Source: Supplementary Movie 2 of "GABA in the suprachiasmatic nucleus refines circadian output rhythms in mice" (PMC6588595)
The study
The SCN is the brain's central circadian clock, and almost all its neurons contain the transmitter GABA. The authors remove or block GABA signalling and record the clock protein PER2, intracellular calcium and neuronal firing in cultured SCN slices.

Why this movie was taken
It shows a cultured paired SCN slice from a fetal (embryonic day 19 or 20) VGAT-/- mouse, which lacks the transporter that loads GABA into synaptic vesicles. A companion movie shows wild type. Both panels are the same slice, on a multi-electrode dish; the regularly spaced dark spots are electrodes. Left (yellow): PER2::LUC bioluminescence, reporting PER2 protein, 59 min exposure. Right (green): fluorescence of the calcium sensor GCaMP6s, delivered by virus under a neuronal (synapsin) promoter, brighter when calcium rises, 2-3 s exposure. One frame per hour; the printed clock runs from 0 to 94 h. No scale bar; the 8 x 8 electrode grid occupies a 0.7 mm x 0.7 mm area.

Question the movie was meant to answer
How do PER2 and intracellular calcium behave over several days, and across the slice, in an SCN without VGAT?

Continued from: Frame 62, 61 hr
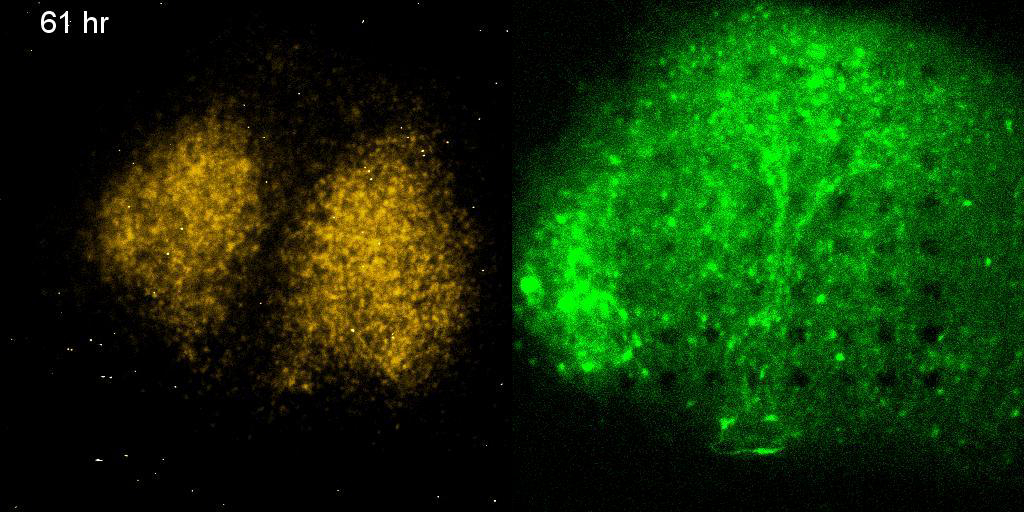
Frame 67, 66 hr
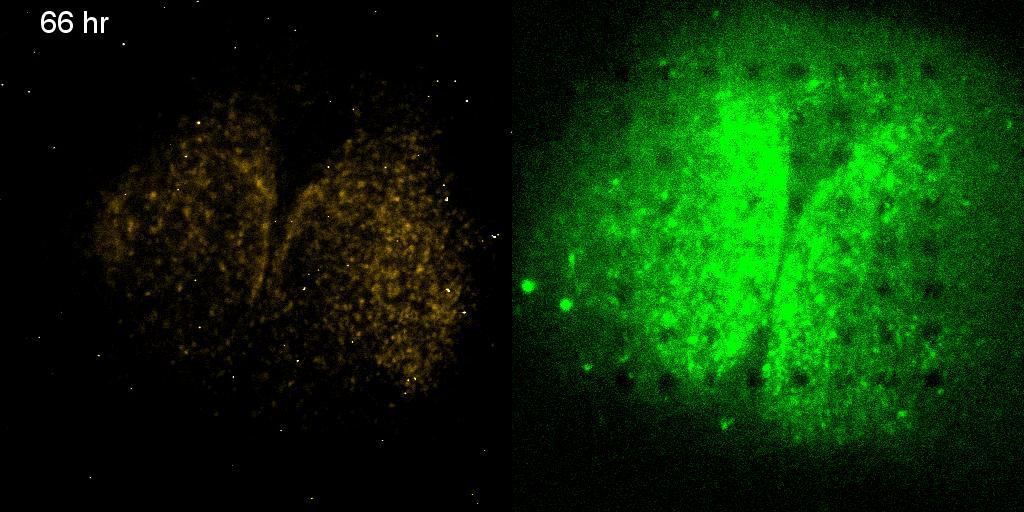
SCN neurons begin their next daily calcium rise while PER2 falls to its trough, again without vesicular GABA release. The 61 h burst has ended by 62 h, and the surrounding network looks quiet through 66 h apart from a slight rise at 65 h, so this rise is unusually clear of bursts. Calcium first strengthens along the medial strands, especially the leading nucleus's dorsomedial edge at 62-63 h. It then spreads laterally and ventrally, filling that nucleus's medial half by 65-66 h with scattered saturated patches, while its partner follows more weakly. This hours-long climb contrasts with the abrupt bursts and probably reflects rising daily excitability and calcium entry. The strands merge into this rise, strengthening the case that they include early-phased rim neurons.

PER2 drops steadily, persisting longest in the partner's lateral cells. Thin medial rims reappear at 65-66 h, about 24 h after their previous return and hours after calcium began rising there. Repression has probably lifted first in these cells, restarting *Per2* transcription.

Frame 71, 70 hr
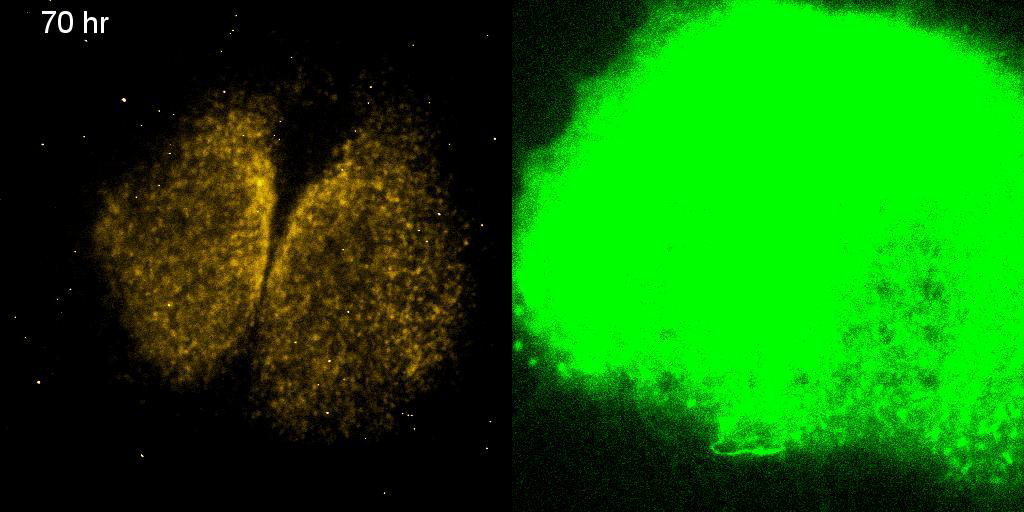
The molecular clock turns into its fourth PER2 rise without vesicular GABA release, and a massive network burst then overlays the SCN's daily calcium peak. PER2 in the leading nucleus bottoms out at about 65-66 h, some 24 h after its previous trough. Its medial rim strengthens first and its interior fills from 68 h, while the partner follows and its lateral cells are last to turn. CLOCK and BMAL1 have probably resumed *Per2* transcription, and PER2 climbs smoothly through the burst.

Calcium in both medial halves stays high and broadens into the partner through 68-69 h. The surround bursts modestly at 67 h and is quieter at 68 h; at 69 h a neuronal cluster lateral to the leading nucleus and the fine ventral midline process are bright beside weak dorsal signal. In the fast recording of this slice, the same cells look like this seconds after each burst, as calcium lingers there longer than dorsally, so the 69 h frame probably caught a burst's tail. By 70 h nearly the whole slice saturates, and only the partner's late-phased lateral interior remains relatively low. The burst may engage SCN neurons too, but saturation and scattered light hide how many.

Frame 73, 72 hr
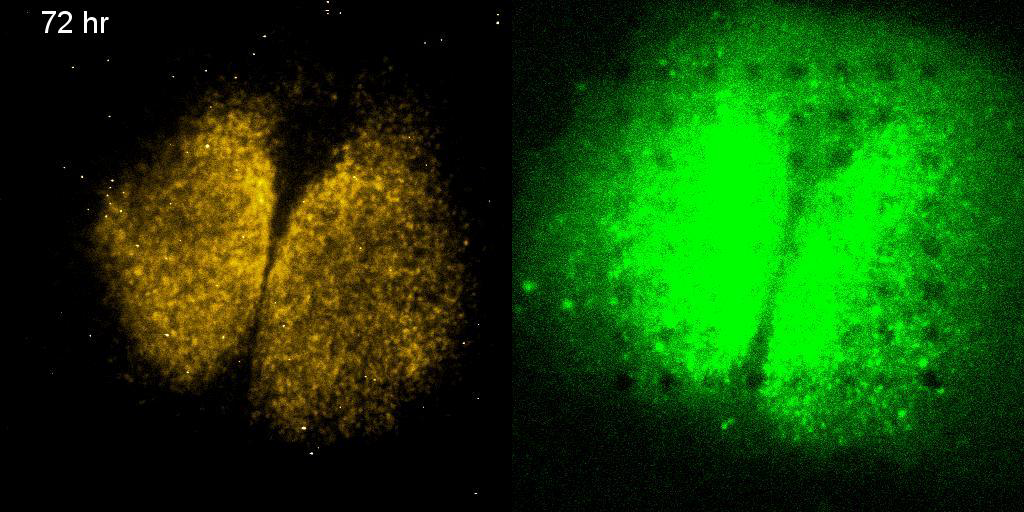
The SCN's own daily calcium peak emerges between network bursts, and PER2 keeps climbing without vesicular GABA release. At 71 h calcium has fallen lateral to the partner but still saturates dorsal tissue and the side of the leading nucleus. Because full bursts in the fast recording of this slice mostly last 4-8 s, this is probably a different burst from the one at 70 h, caught smaller or later in its course. By 72 h the surround is quiet, yet most of the leading nucleus's medial half and a broad medial band of its partner remain near saturation. This calcium therefore does not depend on a burst in progress and probably reflects high daily excitability and calcium entry.

The cleft and its bordering strands are now dimmer than the bands beside them, and the partner's lateral neurons are only patchily active, consistent with a wave that is leaving the rims and moving outward. Similar bands appeared at 47-48 h, about one cycle earlier.

PER2 rises hourly in both nuclei, with the leading interior filling in toward its medial rim's level. The rise continues smoothly through the bursts, as *Per2* synthesis probably outpaces degradation.

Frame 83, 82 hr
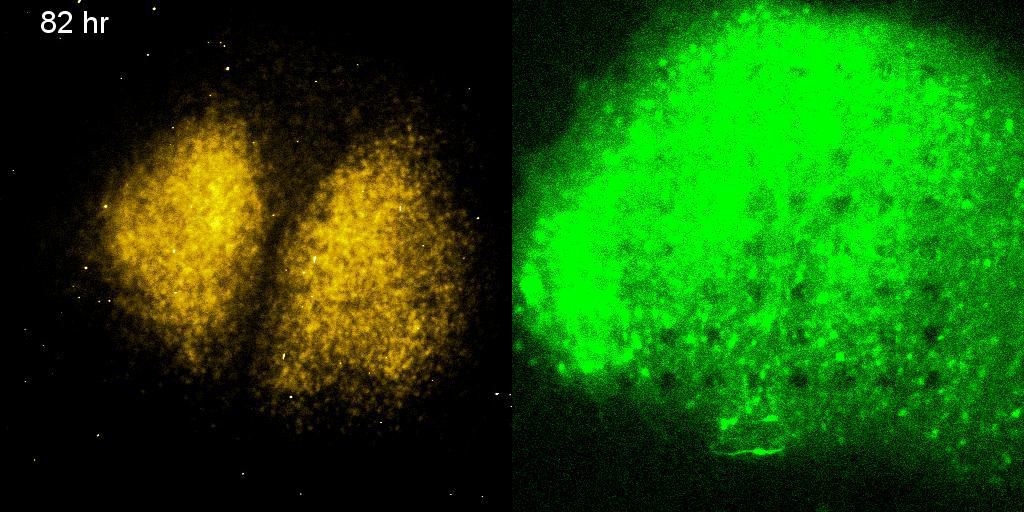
The leading nucleus passes its fourth PER2 crest as its daily calcium peak fades, so calcium still precedes PER2 without vesicular GABA release. PER2 there becomes most intense dorsomedially, crests at about 77-78 h, roughly 25 h after its previous crest, and has clearly fallen by 82 h, with ventral and medial cells receding. Its partner crests about an hour later and nearly matches it by 82 h. The once-bright medial rims fade while the interiors still rise; repression and degradation have probably overtaken synthesis there first.

At 73 h another burst saturates almost the whole slice, as at 70 h, sparing only the partner's lateral interior; it is gone by 74 h and PER2 climbs smoothly through it. SCN calcium stays near saturation medially until about 77 h, then shrinks by 80 h to a dorsal interior focus in the leading nucleus and a patchy band away from the cleft in its partner, probably as daily excitability falls.

At 79 h the lateral cluster and ventral process are bright with only a weak dorsal response, again the pattern that follows a burst by seconds in the fast recording. At 82 h the cluster and dorsal tissue are strongly engaged together.

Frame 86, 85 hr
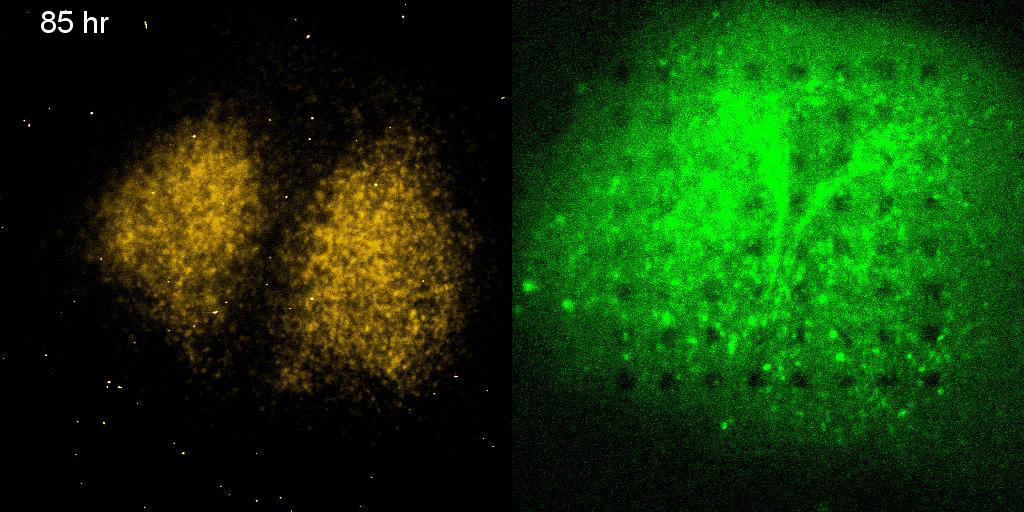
The early-phased medial neurons begin another calcium rise while PER2 falls through the SCN, again without vesicular GABA release. The 82 h burst has ended by 83 h, with calcium back down dorsally, in the lateral cluster and in the fine ventral process bridging the midline, so that process probably belongs to the bursting network. With the surround still quiet, the cleft-lining strands and the leading nucleus's dorsomedial cells then brighten each hour, nearing saturation dorsomedially by 85 h; the partner's medial edge follows more weakly. The strands rose similarly at 57-60 h, about 25 h earlier. This gradual recurrence favours circadian excitability and calcium entry over leftover burst calcium.

PER2 in the leading nucleus is now in its steepest fall, at less than half its crest by 85 h, its ventral and medial cells thinning first. Its partner dims less and is slightly brighter by 85 h, so a small lag persists into this fourth decline. Degradation is probably overtaking repressed synthesis, first in the leading nucleus.

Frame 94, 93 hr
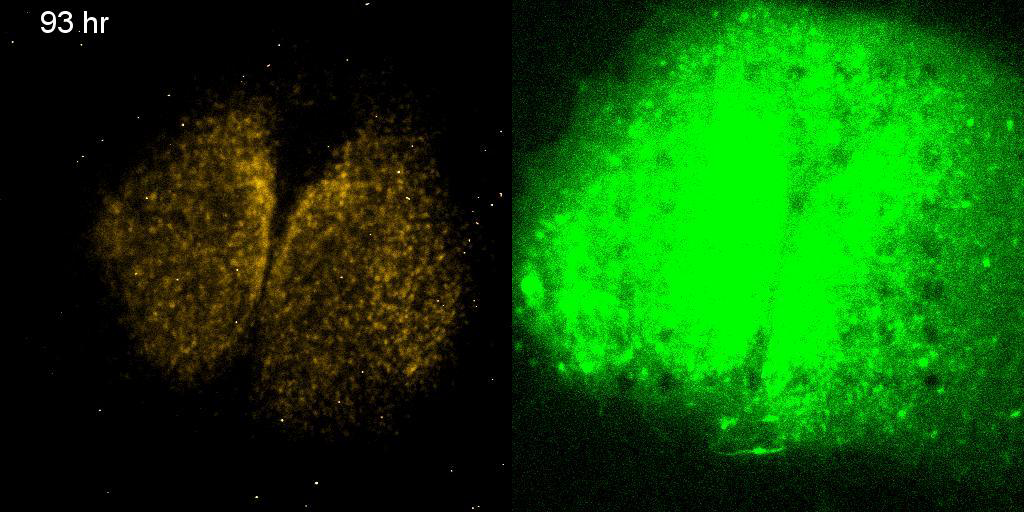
The molecular clock passes its PER2 trough and starts a fifth rise without vesicular GABA release, preceded again by the SCN's own calcium wave. At 86 h a burst saturates nearly the whole slice, including the fine ventral midline process, sparing mainly the partner's ventral and lateral interior. At 87 h the lateral cluster and ventral process are still bright, and by 88 h the surround is quiet, yet calcium in both medial halves stays high and spreads outward through 92 h, so this rise probably reflects daily excitability and calcium entry.

PER2 keeps falling through 88-89 h, so even this huge burst produces no PER2 increase within two to three hours. Thin medial rims return at 89-90 h, about 24 h after their last return and several hours after calcium began rising there. The leading interior turns up after about 90 h, while its partner's lateral cells retain older PER2; *Per2* transcription has probably restarted medially first.

At 93 h the lateral cluster, its two round cells and the ventral process are bright with a modest dorsal response, probably the fading stage of a burst overlapping the daily calcium peak.

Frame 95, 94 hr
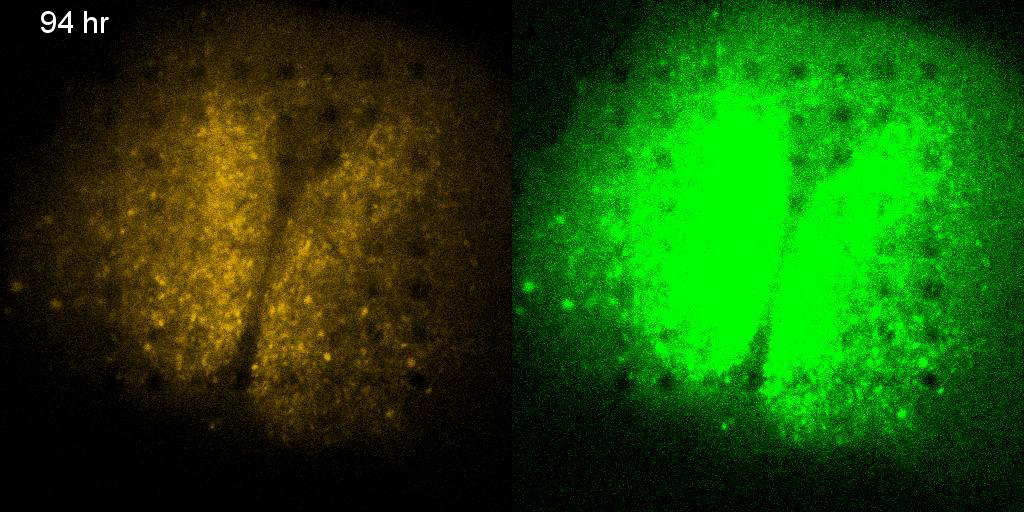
The network burst has cleared, and the SCN's own daily calcium peak remains. By 94 h the lateral cluster has dimmed, its two round cells have shrunk in signal and the fine ventral process has vanished, while the leading nucleus's medial half and a broad medial band of its partner stay saturated. The broad bands beside a thin, dimmer cleft resemble those at 72 h and 47 h, so the daily calcium peak recurs for another cycle without vesicular GABA release.

PER2 cannot be judged here: the PER2 panel suddenly shows electrode shadows and the calcium panel's cell pattern, so it is almost certainly a fluorescence exposure rather than a PER2 jump. If so, it gives a less saturated view of calcium, strongest in a dorsomedial band set back from the leading nucleus's edge, with many separate bright neurons ventrally. This fits a wave already moving off the rim and suggests cells differ in calcium level within the apparently uniform peak, though sensor expression may contribute.

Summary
In SCN neurons, CLOCK and BMAL1 drive *Per2* transcription until PER and CRY repress it, and excitability and calcium follow this daily cycle. Without vesicular GABA loading, both nuclei kept cycling. PER2 in the leading nucleus crested at about 2-3, 28, 53 and 77-78 h, with troughs near 16, 41, 65-66 and 90 h, a period of about 24.5 h. Its partner followed by about an hour. Within each nucleus, medial cells generally turned first and lateral cells last. SCN calcium peaked about 6-7 h before PER2 and moved outward from the cleft.

Superimposed on this, neurons around the clock, and probably some within it, surged strongly in about a quarter of hourly frames, from 4 to 93 h and most extensively at 70, 73 and 86 h. A separate 30-minute recording of this slice shows full bursts every 2-5 min, mostly lasting 4-8 s. They are probably excitatory and unchecked by GABA. PER2 continued smoothly throughout.

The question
PER2 rhythms, their spatial order and the calcium-first sequence persist without VGAT: compare PER2 near its crest at 27 h with its early rise at 47 h, when calcium is already high medially. The wild-type companion slice shows the same features, with a calcium lead of about 4-7 h and nuclei aligned within about 1.5 h; published wild-type slices give about 6 h (PMC5290527). It lacks the abrupt whole-slice surges, so the bursts are the clear difference.

Limits are one slice per genotype, sampling too slow for burst rate, and saturation of calcium peaks. PER2 crests shrink and GCaMP6s signal grows over the days; calcium signal grows in wild type too, so these trends need not reflect VGAT. The 94 h PER2 panel is almost certainly fluorescence, so PER2 is usable only to 93 h.

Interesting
1. The two nuclei stay within about an hour, and the lag narrows from about 1.4 to 0.6 h over four cycles. Coupling that does not need vesicular GABA may hold them together, or similar periods may suffice. The narrowing is small and from one slice. Test many slices of both genotypes, with the midline cut.

2. A neuronal cluster lateral to the leading nucleus is bright at 69, 79 and 93 h with weaker dorsal signal. Fast recording shows this pattern in the seconds after a burst begun elsewhere: dorsal tissue rises at onset and the cluster fades last. Prolonged firing or slow calcium clearance could explain it. Test with electrode recordings, glutamate-receptor blockers and local silencing.

3. Medial rim PER2 runs about 2-3 h ahead of the neighbouring interior, a lead that may grow slightly. Rim cells may pace the wave; in rat SCN a medial region has an intrinsically shorter period (PMC9578605). Early phase is well supported; a shorter period here is not resolved. Test with longer single-cell recordings, cell-type markers and rim removal.

